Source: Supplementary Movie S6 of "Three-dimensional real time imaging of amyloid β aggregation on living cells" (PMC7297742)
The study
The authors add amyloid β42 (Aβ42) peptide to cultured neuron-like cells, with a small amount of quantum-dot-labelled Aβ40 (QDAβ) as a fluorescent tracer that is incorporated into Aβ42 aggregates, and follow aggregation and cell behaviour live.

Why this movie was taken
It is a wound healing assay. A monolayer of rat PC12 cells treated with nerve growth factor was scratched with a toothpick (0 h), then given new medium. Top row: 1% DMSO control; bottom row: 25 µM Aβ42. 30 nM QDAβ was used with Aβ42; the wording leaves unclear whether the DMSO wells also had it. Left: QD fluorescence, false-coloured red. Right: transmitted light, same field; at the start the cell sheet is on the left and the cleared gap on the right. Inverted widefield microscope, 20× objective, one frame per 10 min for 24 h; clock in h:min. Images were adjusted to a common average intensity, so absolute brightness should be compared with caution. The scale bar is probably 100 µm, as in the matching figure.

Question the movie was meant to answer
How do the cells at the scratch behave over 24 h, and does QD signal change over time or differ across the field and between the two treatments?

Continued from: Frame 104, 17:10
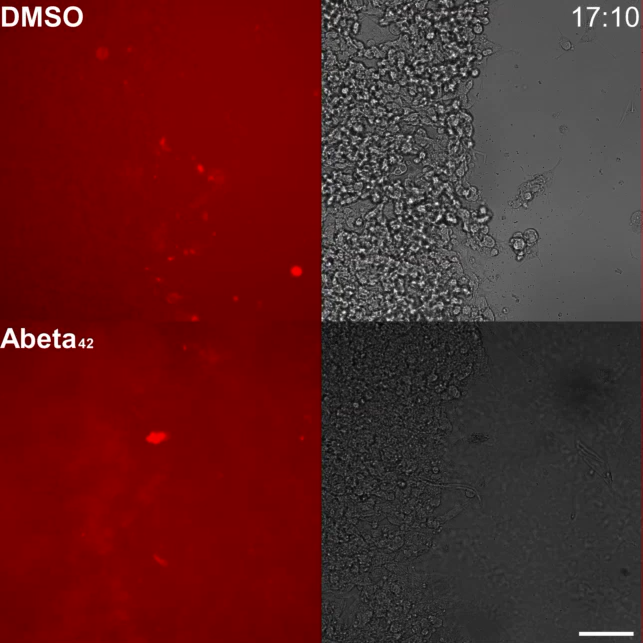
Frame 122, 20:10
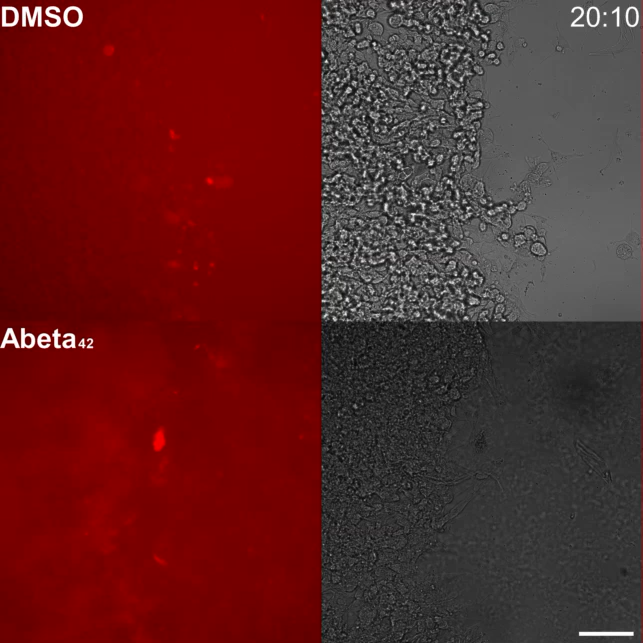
DMSO cells are now closing the gap partly by joining up with stranded survivors. The front's projection reaches the lower cluster between about 17:40 and 18:10, and the chain stays linked despite reshuffling, suggesting stable cell–cell adhesion. The upper cluster's refractile cells then elongate toward the sheet and by 20:10 meet a second branch of the projection. A flat, star-shaped body with fine processes, probably a well-attached cell, stays behind. Elsewhere the DMSO front gains about 25 µm on average, with thin spread cells in the recess below the projection.

The Aβ42 front gains less than 10 µm on average, while a thin process from its upper edge keeps lengthening by several micrometres per hour, a plausible rate for a neurite or elongating cell. The edge fibre straightens and appears to fork as cells pull on it. Stranded helpers still favour the DMSO well.

The main Aβ42 QD particle begins to tilt around 17:30 and turns from lying across the gap to along the front, mostly by 19:40, together with its dark clump. Cell-like bodies and thin processes reach it then, so cells may be tugging it. The QD cloud over that sheet brightens while the gap dims, as if tracer moves from medium to cell-associated aggregates. In the DMSO well, QD spots stay with the upper cluster as it moves; the brightest spot drifts out of view after 18:40.

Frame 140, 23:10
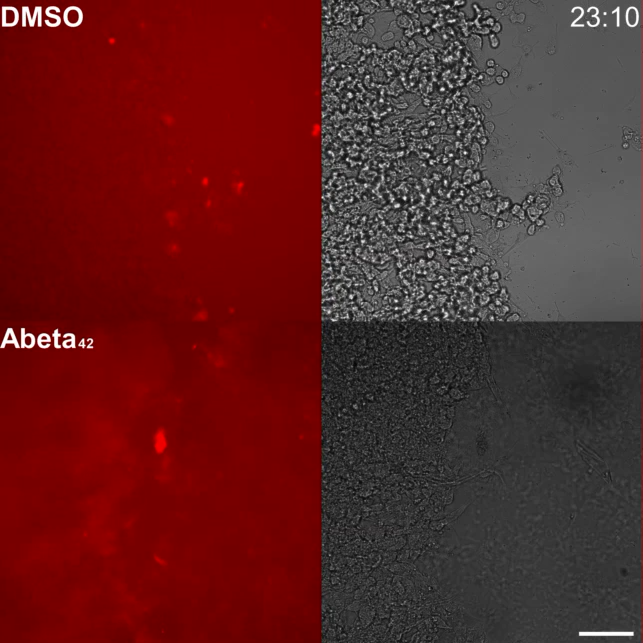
DMSO cells are consolidating their bridge to the stranded survivors rather than advancing evenly. The upper cluster's contact, which I took as made at 20:10, was temporary: its cells bunch up and stand clear by 21:10. The lower cluster then pivots about 60 µm along the front and meets them around 21:40–22:10, leaving one knobbly branch. Contractile tension through cell–cell contacts, with some regripping of the dish, probably drives this. Elsewhere that front gains only about 0–35 µm, with openings remaining behind it, so outward redistribution seems to be slowing.

The Aβ42 front gains only about 2 µm per hour, even beneath the edge fibre, although the thin process along its upper edge still lengthens slowly, to nearly 90 µm. Reduced motility is plausible. Aggregates could pin cells in place, as reported for endothelial cells (PMC8685982), rather than weaken their adhesion, but one uneven field without matching stranded cells cannot prove either.

The QD cloud over the Aβ42 sheet continues to brighten slowly and the gap stays granular, so aggregate is probably still accumulating around cells. In the DMSO well, QD-channel spots keep travelling with the upper cluster, by bound tracer or autofluorescence, and another accompanies a loose clump entering the far gap.

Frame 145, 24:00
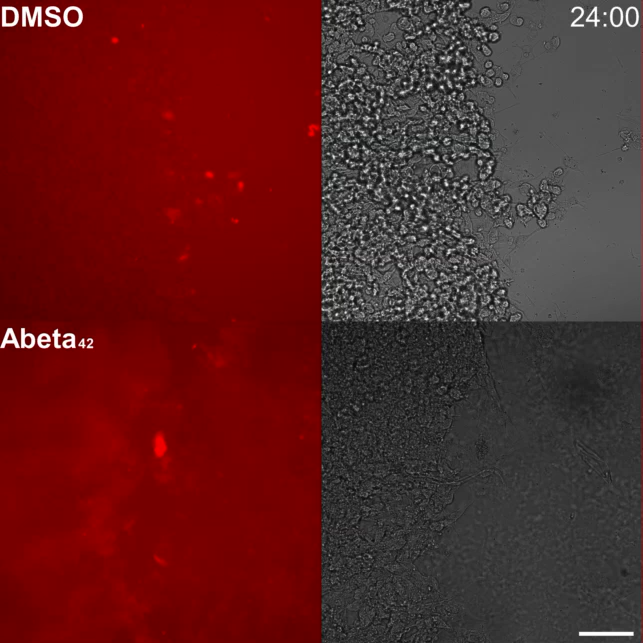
The DMSO bridge turns out to be less secure than I suggested: its refractile cells part by about 23:40, leaving roughly 15–20 µm between the sheet's projection and the outer cluster. Flattened cells or thin processes may still link them underneath. Cells on both sides are probably rounding up, their contraction pulling contacts apart. Just above, edge cells draw out into a thin arc around an opening, gaining perhaps 10–20 µm by stretching the sheet.

The Aβ42 front stays put. The thin process along its upper part extends only a few micrometres, continuing the slow growth of previous hours, so it is probably a neurite or a stretched edge cell: these cells can still elongate while the front as a whole is stalled. At 24 h neither gap has closed. The greater DMSO advance fits impaired motility with Aβ42, but cannot prove it.

The QD cloud over the Aβ42 sheet is at its strongest, patchy and ending near the cell edge, while the gap between patches stays dimmer. The DMSO sheet has no such cloud, so aggregate around treated cells is the best reading. The main Aβ42 particle shifts slightly with its dark clump. DMSO spots remain discrete, one still over the outer cluster.

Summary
NGF-treated PC12 cells close a scratch only when their grip on the dish overcomes cell–cell cohesion and contraction. For two to three hours both fronts recoiled, about 10–15 µm with DMSO and 20 µm with Aβ42, while holes opened within the sheets and stranded DMSO clusters repeatedly spread and contracted. The DMSO front then crept outward from about 04:00, sped up to roughly 15 µm/h between 08:00 and 17:00, opening spaces behind it, and from 17:40 linked unstably with stranded clusters. Aβ42-treated cells filled many internal holes and advanced at about 7 µm/h from 08:00 to 17:00, then at only about 2 µm/h. By 24:00 the DMSO front had gained about 200 µm on average (75–260 µm, more at the bridge) and the Aβ42 front about 70 µm (35–110 µm); neither gap had closed.

QD signal became patchy over the Aβ42 sheet from about 11:00, with early patches mostly near the edge, then grew into a cloud through 24:00 while the gap dimmed slightly. Peptide was probably aggregating around cells.

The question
Largely answered for description, not for cause. Both fronts recoil early (00:00–03:00), then DMSO cells advance about three times farther (24:00). This supports reduced collective movement with Aβ42. The slowing coincides with aggregate build-up, and in endothelial cells aggregates anchor cells and suppress motility (PMC8685982), but one uneven field per well, different early damage and stranded DMSO helpers prevent a firm conclusion. QD signal also differs. With Aβ42 it is slightly weaker over cells at 00:00, patchy by 11:10, and a cloud ending near the cell edge at 24:00. This fits the authors' description of aggregation at the wound edge. DMSO shows small spots, some drifting and some travelling with stranded cells, but no cloud, which argues against autofluorescence alone. The brightest particles in both wells brighten in the first hours, so particle brightness does not report Aβ42 growth. Intensity adjustment and uncertain tracer content in DMSO still limit comparison.

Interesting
1. The bare dish in the Aβ42 gap turns granular from about 11:00 and levels off around 19:00, while the DMSO gap stays smooth; treated cells lose contrast even earlier. An aggregate film could coat dish and cells and pin them. In a companion movie of PC12 cells with Aβ42, similar granules accompany QD aggregates around cells. Sure of the texture, fairly sure it is aggregate, unsure that it slows cells. Test with thioflavin or anti-Aβ staining, confocal sections and cell-free wells.

2. Aβ42-treated cells refill holes, spread along a fibre and extend a thin process while their open front slows. Cells may still move where neighbours or fibres offer grip. Fairly sure of the pattern, unsure of mechanism. Test by tracking labelled cells on laminin or collagen lines, with and without Aβ42.

3. Both sheets recoil before advancing, and the DMSO front speeds up markedly only near 08:00. Cells may need to rebuild adhesions or relax contraction after wounding. Fairly sure of the timing, less of the cause. Test with traction-force imaging, low-dose blebbistatin, and extra laminin.

